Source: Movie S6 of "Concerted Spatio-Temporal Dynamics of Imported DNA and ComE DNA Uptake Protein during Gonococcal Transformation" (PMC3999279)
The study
The authors give fluorescently labelled DNA to the Gram-negative bacterium Neisseria gonorrhoeae, which mostly grows as pairs of cocci (diplococci), and use microscopy of single cells to study how DNA is taken up and where it is found afterwards.

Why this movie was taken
It follows labelled DNA already associated with cells over a longer period. In this experiment cells were incubated for 1 h with 3 kbp Cy3-DNA fragments, washed, then given unlabelled DNA; the caption does not restate this treatment for the movie. The strain is probably ΔpilV (lacking a minor pilin, which raises DNA uptake), but this is not stated for the movie. Left: brightfield, showing the cell shape. Right: fluorescence of Cy3, shown in grey, reporting where labelled DNA is; unlabelled DNA is not visible. Frames are 3 min apart, 21 frames. No clock or scale bar is visible in the frames supplied.

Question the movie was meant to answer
Does the distribution of the Cy3-DNA signal within the cells change over time, and if so, how?

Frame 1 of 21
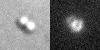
This diplococcus, two cocci joined at a shared septum, has taken up DNA very unequally: one coccus carries most of the Cy3-DNA, roughly three quarters of the pair's signal, while its partner is dim, at about 40% of the brightness of the loaded coccus's rim. In the loaded coccus the DNA lies mostly around the edge, in an uneven ring with brighter patches and a dimmer centre. That pattern fits DNA in the periplasm, the thin compartment between outer and inner membranes, although this image alone cannot exclude DNA bound to the outer surface.

From other work, gonococci recognise DNA carrying a short uptake sequence and bring it through the outer membrane in a process that needs the type IV pilus machinery, including the PilQ secretin pore. In the periplasm, the DNA-binding protein ComE is thought to hold the double-stranded DNA and help pull it in. One strand then crosses the inner membrane through ComA and can recombine with the chromosome. In Campylobacter, a covalently attached label is thought to block that last step and trap DNA in the periplasm (PMC10046745), which may also apply here.

The experiment asks what happens to this stored DNA over the next hour: whether it stays around the edge, gathers into foci, moves to the partner or is lost. The inequality probably reflects different uptake before filming, perhaps because the two cocci differ in active uptake machinery. Cy3 reports the label, so fading could mean bleaching as well as DNA loss.

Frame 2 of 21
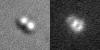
The loaded coccus still holds its Cy3-DNA around the edge, but within 3 min the distribution looks less even. Signal is now strongest in two patches, one on the side facing the partner and one on the far side, with a dimmer centre between them. If real, this means the stored DNA is not fixed in place: fragments could shift within the periplasm and cluster, probably while bound to ComE, which in other work gathers into foci together with imported DNA. One interval cannot establish this, because a small change in focus or cell tilt, or the smoother image here, could also make patches stand out.

The partner's faint signal is slightly clearer and seems to follow its outer edge, suggesting that it too holds a little DNA at the periphery. That is not evidence of transfer, since the inequality between the cocci persists. The diplococcus keeps its paired shape, with no visible division or separation.

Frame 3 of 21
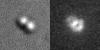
The loaded coccus keeps its stored DNA in the same two accumulations for another 3 min, one facing the septum and one on the far side. This persistence makes them more likely to be real local concentrations than momentary noise. DNA between them still follows the cell edge around a small dim centre, so the signal remains an uneven ring and has not collapsed into a single focus. The septum-side patch looks a little broader and the far one slightly shifted along the rim, which could be fragments moving slowly within the periplasm while held by ComE, but these changes are no larger than a slight tilt or refocus could produce.

The partner's faint signal now looks more evenly spread, which weakens my earlier suggestion that it traces the outer edge. Its Cy3-DNA remains far below that of the loaded coccus, so there is still no sign of the two sharing DNA across the septum.

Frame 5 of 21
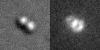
The loaded coccus is still holding its DNA in the same two accumulations, but over these 6 min the one facing the partner has lengthened along the rim. It now forms a band roughly parallel to the septum, and the dim centre has narrowed from a spot into a slit between this band and the far-side patch. The band was already there at the intermediate time point, so this is more than single-frame flicker. A small rotation or refocus of the coccus could still explain it. If real, DNA is probably spreading or regrouping locally along the envelope, as expected for fragments held by ComE but able to shift within the periplasm. The signal has not collapsed into one focus or filled the cell interior.

The partner's faint DNA signal looks patchier, with a weak spot away from the septum, but its texture changes at every time point, so I would not call that a new focus. The loaded coccus shows no obvious loss of Cy3-DNA, and the unequal sharing persists.

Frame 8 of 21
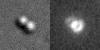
The loaded coccus still keeps most of its DNA toward the periphery after another 9 min, but the fragments there seem to be regrouping. The septum-facing band was still elongated after 3 min, then gave way to a broader mass by 6 min that is still there at 9 min, so the earlier lengthening was not a lasting trend. The mass's centre has also slid about a tenth of the coccus's width toward one flank. The far-side patch now merges into an arc, closing a smoother ring. This is probably slow local redistribution of ComE-bound fragments within the periplasm, though refocusing could also smooth the ring. The dim centre survives but is shallower than at any earlier point, at about four fifths of the rim's brightness, so by itself it is weak evidence on whether labelled DNA stays out of the cytoplasm.

The far-side rim is about a tenth brighter while the partner is not, so display scaling alone does not explain it. Free Cy3-DNA was probably washed away beforehand, which leaves focus or a local gathering of DNA likelier than fresh uptake. There is no visible transfer to the partner, and the diplococcus has neither divided nor separated.

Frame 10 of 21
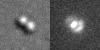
The loaded coccus now holds its Cy3-DNA in two more clearly separated pools: a compact focus on the side facing the partner and a weaker, patchy arc along the far edge. The change was stepwise. After 3 min the ring had become uneven and its dim centre had stretched into a slit; 3 min later the slit nearly isolated the focus. The smooth ring I described before was therefore short-lived, and this resembles the earlier band-and-slit arrangement, so the DNA pattern fluctuates rather than steadily closing into a ring.

Fragments are probably regrouping within the periplasm, perhaps clustering with ComE near the septum. However, the focus looks saturated, so slight bleaching or refocusing could dim the arc while leaving the focus apparently unchanged; I cannot say that DNA moved from one to the other. The partner remains faint, with no visible transfer, and the pair has not divided.

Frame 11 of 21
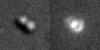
The loaded coccus keeps its densest store of Cy3-DNA beside the septum, while the weaker DNA along its far side has evened out within 3 min. The patchy arc is now a smoother crescent that curves back toward the focus, and the slit between them has shortened to a small dim spot. The two pools were therefore not lastingly separated. The septum-side focus has stayed compact while the rest of the rim varied, so this is probably where most DNA is held, perhaps in a ComE-rich cluster, with fragments elsewhere in the periplasm freer to shift. Slight defocus could also smooth the arc.

Brightfield darkened overall at this time point without a change in cell shape, so illumination or display scaling probably changed, and small brightness differences cannot be read as DNA loss. The partner remains faint, with no visible transfer.

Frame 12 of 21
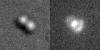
The loaded coccus has kept its DNA store essentially in place over these 3 min. The dense focus beside the septum persists, and the weaker DNA still lies along the far edge, strongest in a short stretch of the rim away from the partner. The dim centre is less distinct than before, but the fine stripes crossing both cocci are a compression effect, so I would not read this as DNA entering the cytoplasm, nor the striped texture in the partner as new foci.

The focus now outlasts several changes in the rest of the rim, which supports a stable local store, probably periplasmic DNA held in a ComE-rich cluster, though this movie does not show ComE. The partner remains faint, so there is still no sign of DNA crossing the septum. Both cocci remain rounded and joined, with no visible division that could redistribute the DNA.

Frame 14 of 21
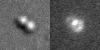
The loaded coccus now holds its Cy3-DNA less as a ring and more as two foci: the lasting one beside the septum and a smaller spot near the far edge. The septum-side focus is no longer quite in place: it has crept along the septum-facing rim toward one flank, by about a tenth of the coccus's width over these 6 min, while brightfield shows the pair still. A ComE-held cluster may be sliding slowly through the periplasm, though slight rolling of the pair would look the same.

The far spot lies within the stretch of rim that was already strongest 6 min ago. That stretch was still part of a continuous arc after 3 min, and the surrounding DNA signal then dimmed and became patchy. Fragments may be condensing locally there, with no need for long-range movement. Bleaching or a display change could contribute, since the partner also looks dimmer and the septum-side focus, partly saturated, would hide a similar loss. Sharper focus could also make the spot stand out. Because this arrangement has just appeared and earlier ones reversed, it is not yet a trend toward foci. The partner shows no gain in DNA signal, and the pair remains undivided.

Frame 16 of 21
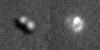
The loaded coccus has shifted its densest DNA store: the focus jumped farther along the septum-facing rim toward the same flank it was already creeping to, by roughly a fifth of the coccus's width. The jump occurred within the first 3 min and the focus then held its new position, while brightfield shows the pair essentially still. Slow creep followed by a quick step would fit a clustered mass of fragments, probably held together by ComE, that slides through the periplasm, but the pair rolling about its long axis would also carry the focus this way without changing its outline.

The rim on the opposite flank, which the focus left, is now weak. The far spot merged into a smooth arc, then a short stretch along the far rim strengthened again, so the two-focus pattern did not last. The focus stands out more strongly against the far rim than before, about 1.4 times as bright compared with 1.25, but this could mean the rim has faded as well as that DNA has gathered. The interior remains dimmer than the rim. The partner has dimmed by about a quarter, partly because blur from the focus no longer reaches it, so there is no sign of transfer.

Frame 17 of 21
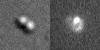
The loaded coccus has kept its densest DNA store at the new position on one flank of the septum-facing rim, now for a third time point. The quick step therefore ended the earlier creep rather than starting a continued drift. A ComE-held cluster that moved and was then caught again in the periplasm would behave this way, but so would a pair that rolled and then settled, so the pause does not separate the two explanations.

The weaker DNA along the far rim has broken from a short continuous band into two or three small patches, with the dim interior still visible between them and the focus. This is within the fluctuation seen before, and compression ripples cross this part of the cell, so I would not count the patches as new foci. The partner's signal is spread more diffusely but remains faint, with no sign of DNA crossing the septum, and the pair remains undivided.

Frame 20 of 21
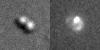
The loaded coccus has kept its main DNA store on the same flank of the septum-facing rim for another 9 min, so the focus has now stayed there for about 15 min since its quick step. If this is a cluster of fragments, probably held by ComE, it moves for a while and then rests.

The weaker DNA is still being rearranged along the far rim. Its small patches fused into a smooth band within 3 min, the band then extended back toward the focus, and most of its signal now lies in one broad patch joined to the focus by a dimmer arc. The fragmentation seen earlier was therefore transient, consistent with fragments shifting locally in the periplasm, though focus changes could contribute.

The outline of the dim area between arc and focus is softer, but its darkest part is still only about half as bright as the far rim, as it was 9 min ago, so labelled DNA has not visibly filled the cell interior. The partner's faint signal now favours its outer end, without a clear gain, and the pair remains undivided.

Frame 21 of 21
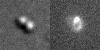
The loaded coccus ends the hour with its DNA still mainly at the periphery. The dense store remains on the same flank of the septum-facing rim, and over these 3 min the broad far-side patch has given way to a more even arc that loops back to it around a dim centre, again about half as bright as the far rim. This image is grainier, probably from compression, so the arc's finer texture is unreliable.

Over the movie, the Cy3-DNA distribution does change. The weaker rim signal alternates reversibly between arcs and patches, but the concentration into one dense focus lasts: its share of the loaded coccus's signal rose from about a fifth to a quarter, while the far rim fell to roughly 70% of the focus's brightness. The focus also moved to one flank and stayed. This fits a periplasmic store, probably ComE-bound and locally mobile, although cell rolling, refocusing and bleaching of the rim remain alternatives. The partner's signal is still faint and now more diffuse, so no transfer is evident. Persistent label does not exclude transport of some DNA into the cytoplasm, because saturation and possible bleaching prevent measuring loss, and the label itself may hold DNA back in the periplasm.

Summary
Gonococci import DNA through the outer membrane. In other work, ComE holds the double-stranded DNA in the periplasm before one strand crosses the inner membrane through ComA. Here one coccus of a pair already carries most of the Cy3-DNA. At 0 min its store forms an uneven ring around a dim centre, as expected for periplasmic DNA. From 3 min two accumulations stand out, one facing the septum and one on the far side; at 21 to 24 min the whole rim is almost equally bright. From about 27 min the septum-side store dominates, while the weaker rim DNA alternates between arcs and patches. Between about 30 and 39 min the focus creeps toward one flank of the septum-facing rim, steps farther the same way by 42 min, then stays there to 60 min. Fragments are probably regrouping in the periplasm, perhaps on ComE, although this movie does not show ComE and cell rolling could mimic the shift. The partner keeps only faint signal, and the pair neither divides nor separates.

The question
Partly answered: the Cy3-DNA distribution does change. Comparing frames 1, 5, 11, 16 and 21, the DNA goes from an uneven ring to one dominant focus plus a weaker rim arc. The focus is about as bright as the far rim for the first 24 min and about 1.4 times as bright from 42 min, and its share of the loaded coccus's signal rises from about a fifth to a quarter. The rim's arcs and patches are reversible; the concentration and the new position are not reversed. The focus travels roughly a third of the coccus's width in all, with the largest step between frames 14 and 15. Throughout, the DNA stays mainly peripheral, with no visible transfer to the partner. The movie cannot give amounts, because the brightest part of the focus is clipped and display scaling probably varies. It also cannot separate DNA movement from rolling, refocusing or rim bleaching, or establish generality from a single pair.

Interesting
First, the two cocci differ strongly in DNA content throughout. The inequality is clear; its cause is not. A companion movie of uptake (10 kbp fragments) also shows one coccus filling into a ring while its partner stays dim, so such inequality can arise during uptake itself. It could reflect different numbers of active uptake machines or different cell-cycle stages. Imaging labelled pilus machinery and ComE during uptake in many pairs would test this.

Second, the focus creeps for about 9 min, steps within about 3 min and then stays put for roughly 18 min. This could be a ComE-DNA cluster that moves and is caught again. In a companion movie, ComE-mCherry goes from an even spread to foci when cells meet unlabelled DNA, and its strongest focus settles near the junction of the two cocci. The unlabelled DNA probably given here could therefore have gathered ComE and the older labelled DNA with it, but that is a guess. I am confident that the signal moved, but unsure that it moved within the cell. Faster three-dimensional imaging with a fixed envelope marker would exclude rolling, and tagged ComE would show whether it travels with the DNA.

Third, the partner and the far rim of the loaded coccus dim together, by roughly two fifths on the display, while the focus hardly dims. The partner's store is therefore not clearly lost faster than other weak stores; what differs is the focus. DNA may leave the dilute stores to join or be processed, or uniform bleaching may be hidden in the focus by clipping and rescaling. In Campylobacter, covalent labels are thought to block entry into the cytoplasm (PMC10046745), so processing of labelled DNA may be limited here too. Raw unsaturated intensities, bleaching controls and a comA mutant would test it.

